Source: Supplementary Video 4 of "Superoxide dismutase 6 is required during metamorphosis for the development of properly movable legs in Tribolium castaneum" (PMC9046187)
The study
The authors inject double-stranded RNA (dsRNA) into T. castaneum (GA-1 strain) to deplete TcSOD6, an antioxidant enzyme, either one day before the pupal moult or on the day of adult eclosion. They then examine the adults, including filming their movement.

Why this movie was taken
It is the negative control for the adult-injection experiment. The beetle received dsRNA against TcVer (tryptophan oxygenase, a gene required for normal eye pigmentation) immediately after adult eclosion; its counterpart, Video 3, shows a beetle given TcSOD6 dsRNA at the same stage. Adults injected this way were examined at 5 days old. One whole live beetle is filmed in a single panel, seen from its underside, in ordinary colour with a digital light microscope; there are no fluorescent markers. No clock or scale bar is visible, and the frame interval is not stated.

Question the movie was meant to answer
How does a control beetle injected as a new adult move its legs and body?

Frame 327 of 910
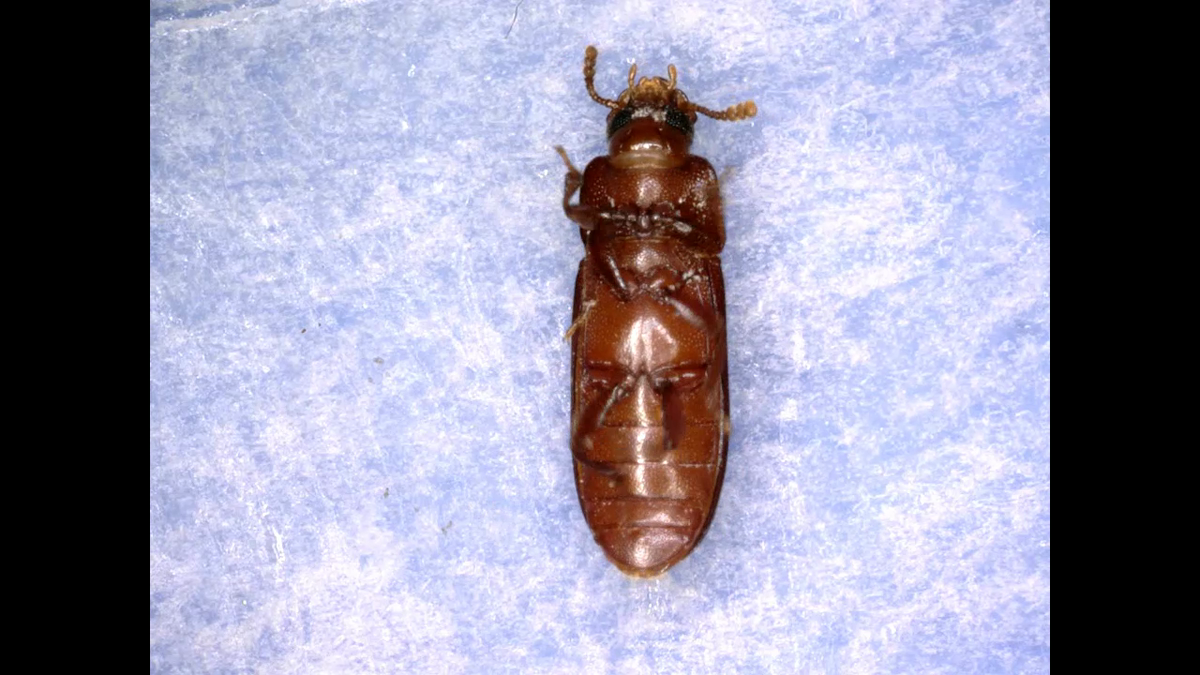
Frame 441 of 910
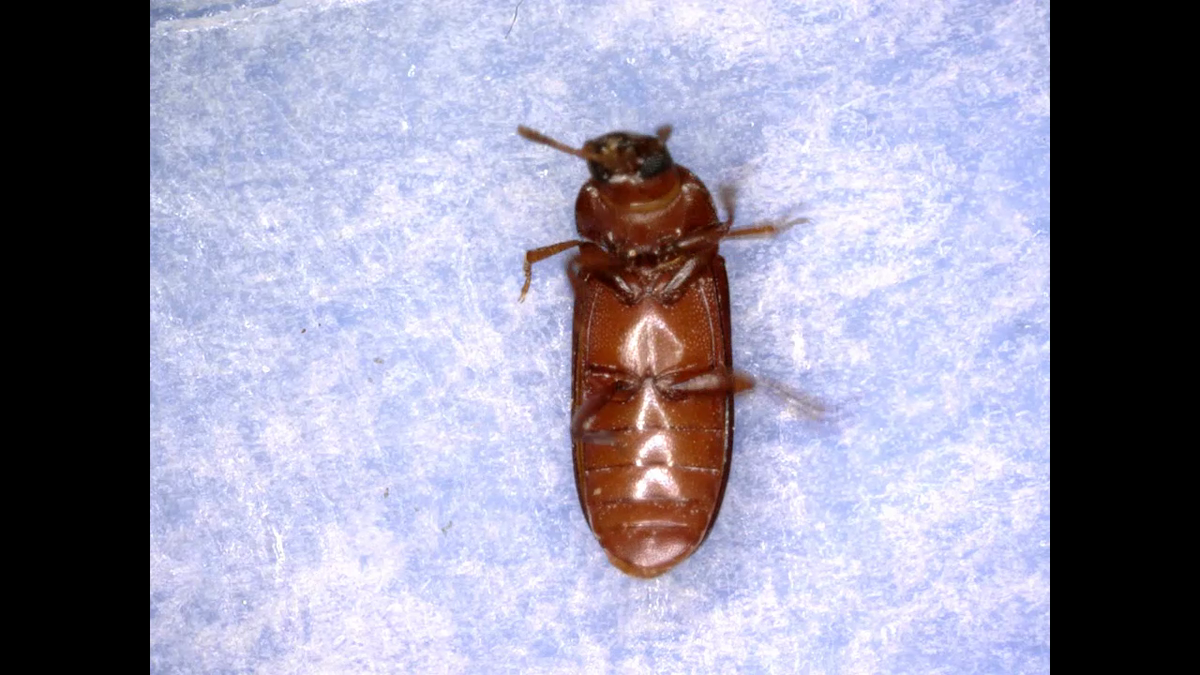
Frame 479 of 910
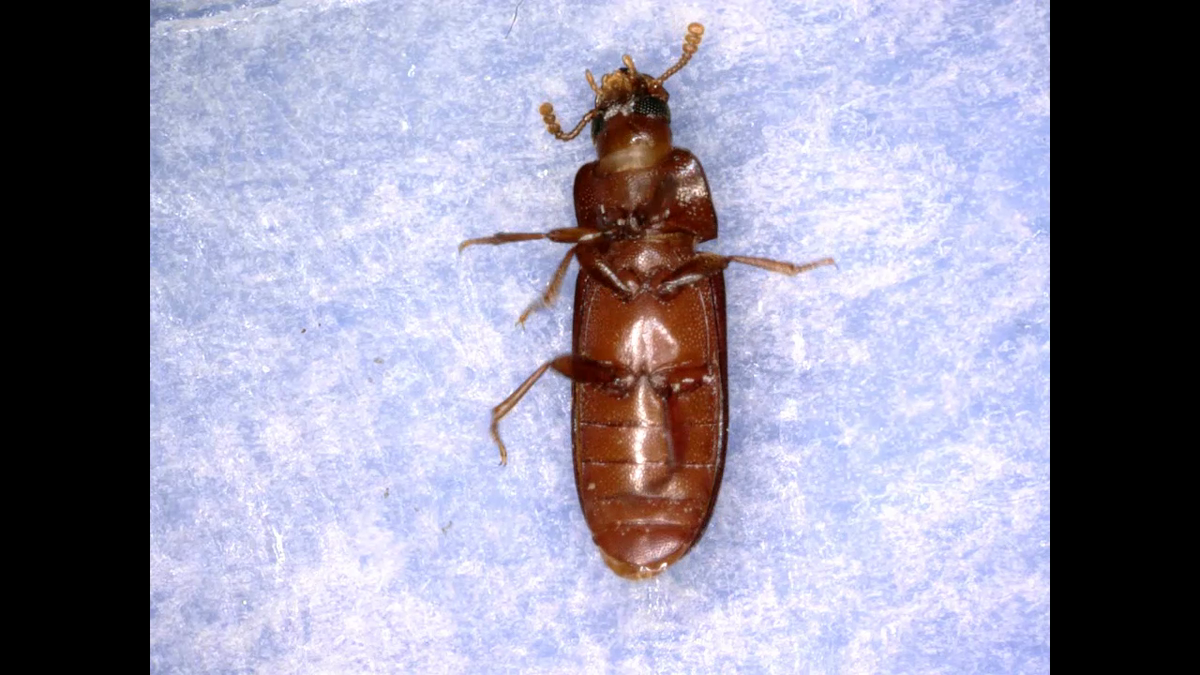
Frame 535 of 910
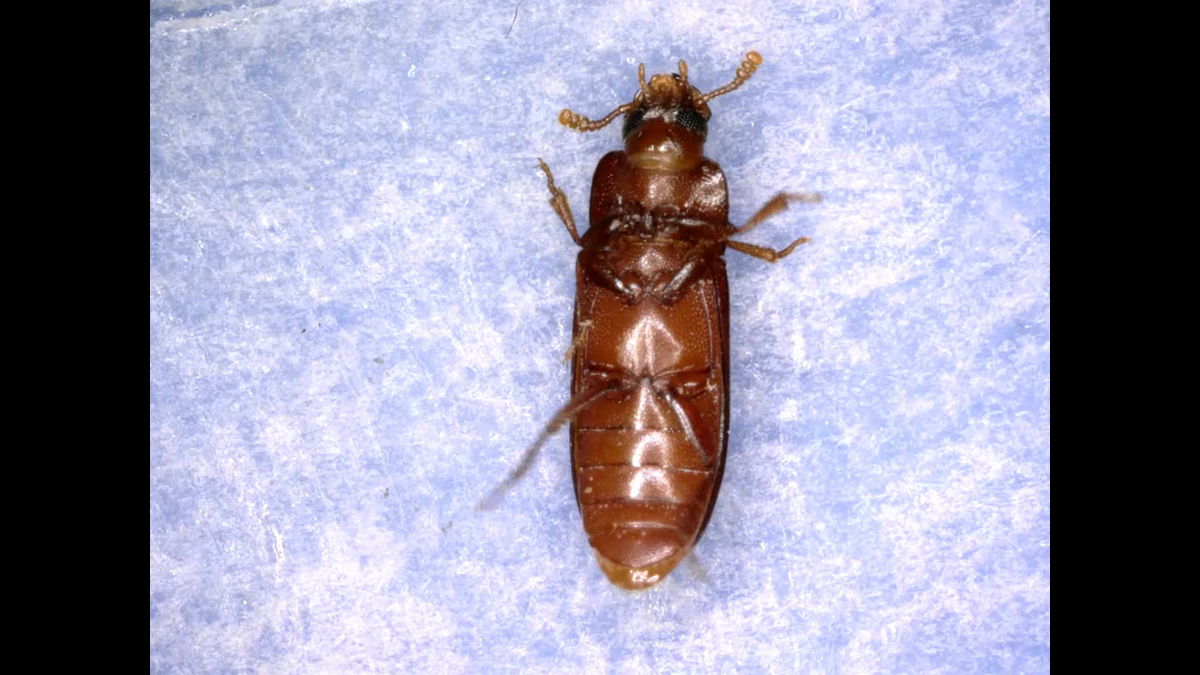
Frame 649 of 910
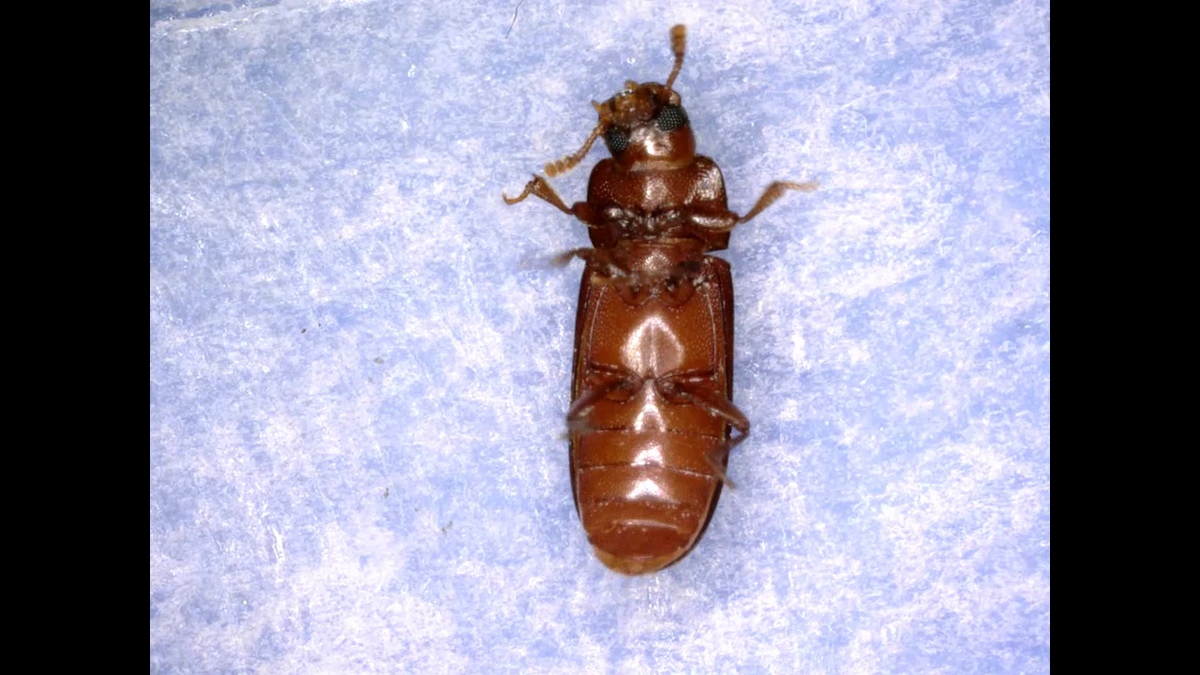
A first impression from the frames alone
Antennae may swing toward the coming turn before the forebody bends. Seen: with a straight, quiet forebody the antennae are often nearly mirror images, spread sideways (182, 260, 597, 753, 805). When the forebody bends right, the left antenna points forward and the right one points sideways or back (63, 479, 493, 649, 701, 857). When it bends left the pattern reverses (364, 877, 883). The left antenna rotates more than the head does at 649, so it is not simply carried. In three cases the asymmetry appears while the head is still nearly straight: right antenna forward at 312-338 before the left bend at 364, and left antenna forward at 623 and 831 before the right turns at 649 and 857. Established: walking insects commonly shift their antennae into a turn. Inference: this overturned beetle may be issuing steering commands, with the antennae moving before neck and trunk.

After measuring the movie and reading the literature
Antennae swing with head turns, without consistent lead
In one beetle filmed on its back, the antennae swung towards the side of the head movement in 12 of 13 turns, but they did not consistently move first, so they do not reliably announce a turn.

First, what counts against a strong claim. The link between antennae and head holds in 12 of 13 head turns in this beetle, but in only 4 of 7 turns in Video 3 and 1 of 6 in Video 1. Video 2 could not be measured because its eyes are pale. Nothing here can be generalised beyond one animal.

A beetle on its back keeps bending its head and forebody from side to side. The first reader suggested that the antennae announce each bend. I tracked both antennae and the head through every second frame (overlays).

The posture is real. With the head turned well to image left, the image-right antenna points forward (34 degrees) and the other out and back (97). With the head straight the values are 77 and 105. With the head turned the other way the image-left antenna comes forward (36), but the opposite one is also fairly forward (49), so the mirror image is incomplete. The antennae swing further than the head would carry them.

The timing claim is not supported. Turn by turn, antennae reached half-way before the head in 5 turns, together in 3, later in 3, and 2 could not be timed. Pooled over the movie the head is two frames ahead, and antennal direction adds nothing to predicting the head, although an artificial lead is recovered. Because individual turns vary, I claim only that no consistent lead exists. Antennal drift before turns is within chance (p 0.12). Some evidence goes the reader's way: when the head is straight, asymmetry correlates weakly with head direction in the following 40 frames (r 0.26, p 0.045), though no less with the preceding 40 (r 0.31).

The three cited examples weaken on inspection. At 623 the head is already turned, and everything returns to straight before the turn at 649, where head and antennae move together. At 831 the head has started first. At 312-338 the asymmetry arose during an earlier head turn at 295-307, yet it does precede a same-side bend, and remains the best case for a lead. The listed counterexample at 535-571 follows an earlier turn.

The paper says only that antennal movement did not differ between groups; its table for this experiment scores legs alone. Linked neck and antennal movement is already part of models of other insects. A joint orienting movement is my inference. Head tilt and unseen contact with legs or paper are untested. I judge this ordinary coordination, seen in one animal.

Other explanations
1. Antennae lead and signal the turn. For: antennae crossed half-way first in 5 of 11 timed turns; straight-head asymmetry weakly correlates with later yaw (p 0.045); 309-349 precedes a same-side bend. Against: 6 of 11 not earlier, no gain in predicting yaw, none of the cited episodes' own onsets is antenna-first, and Video 3 predicts the opposite direction. About 10%.

2. Projection: head pitch and roll out of the plane make equal antennae look unequal. For: head lifting at 301-303 and 353-363. Against: strong asymmetry with flat straight head at 309-341. Not testable from one view. About 15%.

3. Antennal contact with paper or sweeping forelegs. Contact cannot be seen. About 10%.

4. Antennae held fixed in space while the head turns: rejected, predicts the opposite slope sign.

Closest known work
Nearest opened: PMC4543877 (by keyword), stick insect model that couples a neck oscillator to antennal oscillators, mentions rhythmic head yaw (unpublished observation), and cites Durr & Ebeling 2005 for changed antennal movement during turning. Same: neck and antennae treated as coordinated. Differs: upright walking, other insect, no lead time in passages read. Left as new: only a measured same-direction swing in one overturned Tribolium.

PMC4205811 (opened by keyword): walking Drosophila head and body turn at zero lag; honeybee head leads by 8 ms. Same type of lag test, antennae not measured in passages read.

PMC10470933 (opened by keyword): stick insect pathways for antennal direction; anatomy.

PMC8920036, PMC3390555: not opened.

Eight searches found nothing on antenna-head timing in Tribolium or overturned beetles; open-access titles and abstracts only.

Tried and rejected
Dropped from my first draft: 'head slightly ahead in general' and 'antennae relax more slowly than the head'. A check does not support either as a rule: order varies between turns, and straight-head asymmetry relates about equally to past and future yaw.

Silhouette-based forebody displacement gave r 0.22, p 0.21 in the main movie; legs contaminate it, so the claim about the trunk is poorly tested. Velocity cross-correlation was too noisy. Local best lags per turn scatter from -12 to +12 frames. First tip finder merged legs with antennae, replaced. In Video 1 straight-head asymmetry tracks prior, not later, yaw (0.48 against -0.17), in Video 3 later yaw goes the opposite way (-0.29). Limits: about 20% of frames lack usable angles, mostly when the head is lifted; gaps were interpolated in turn tests; timing resolved to 2 frames, frame rate unknown; one animal.

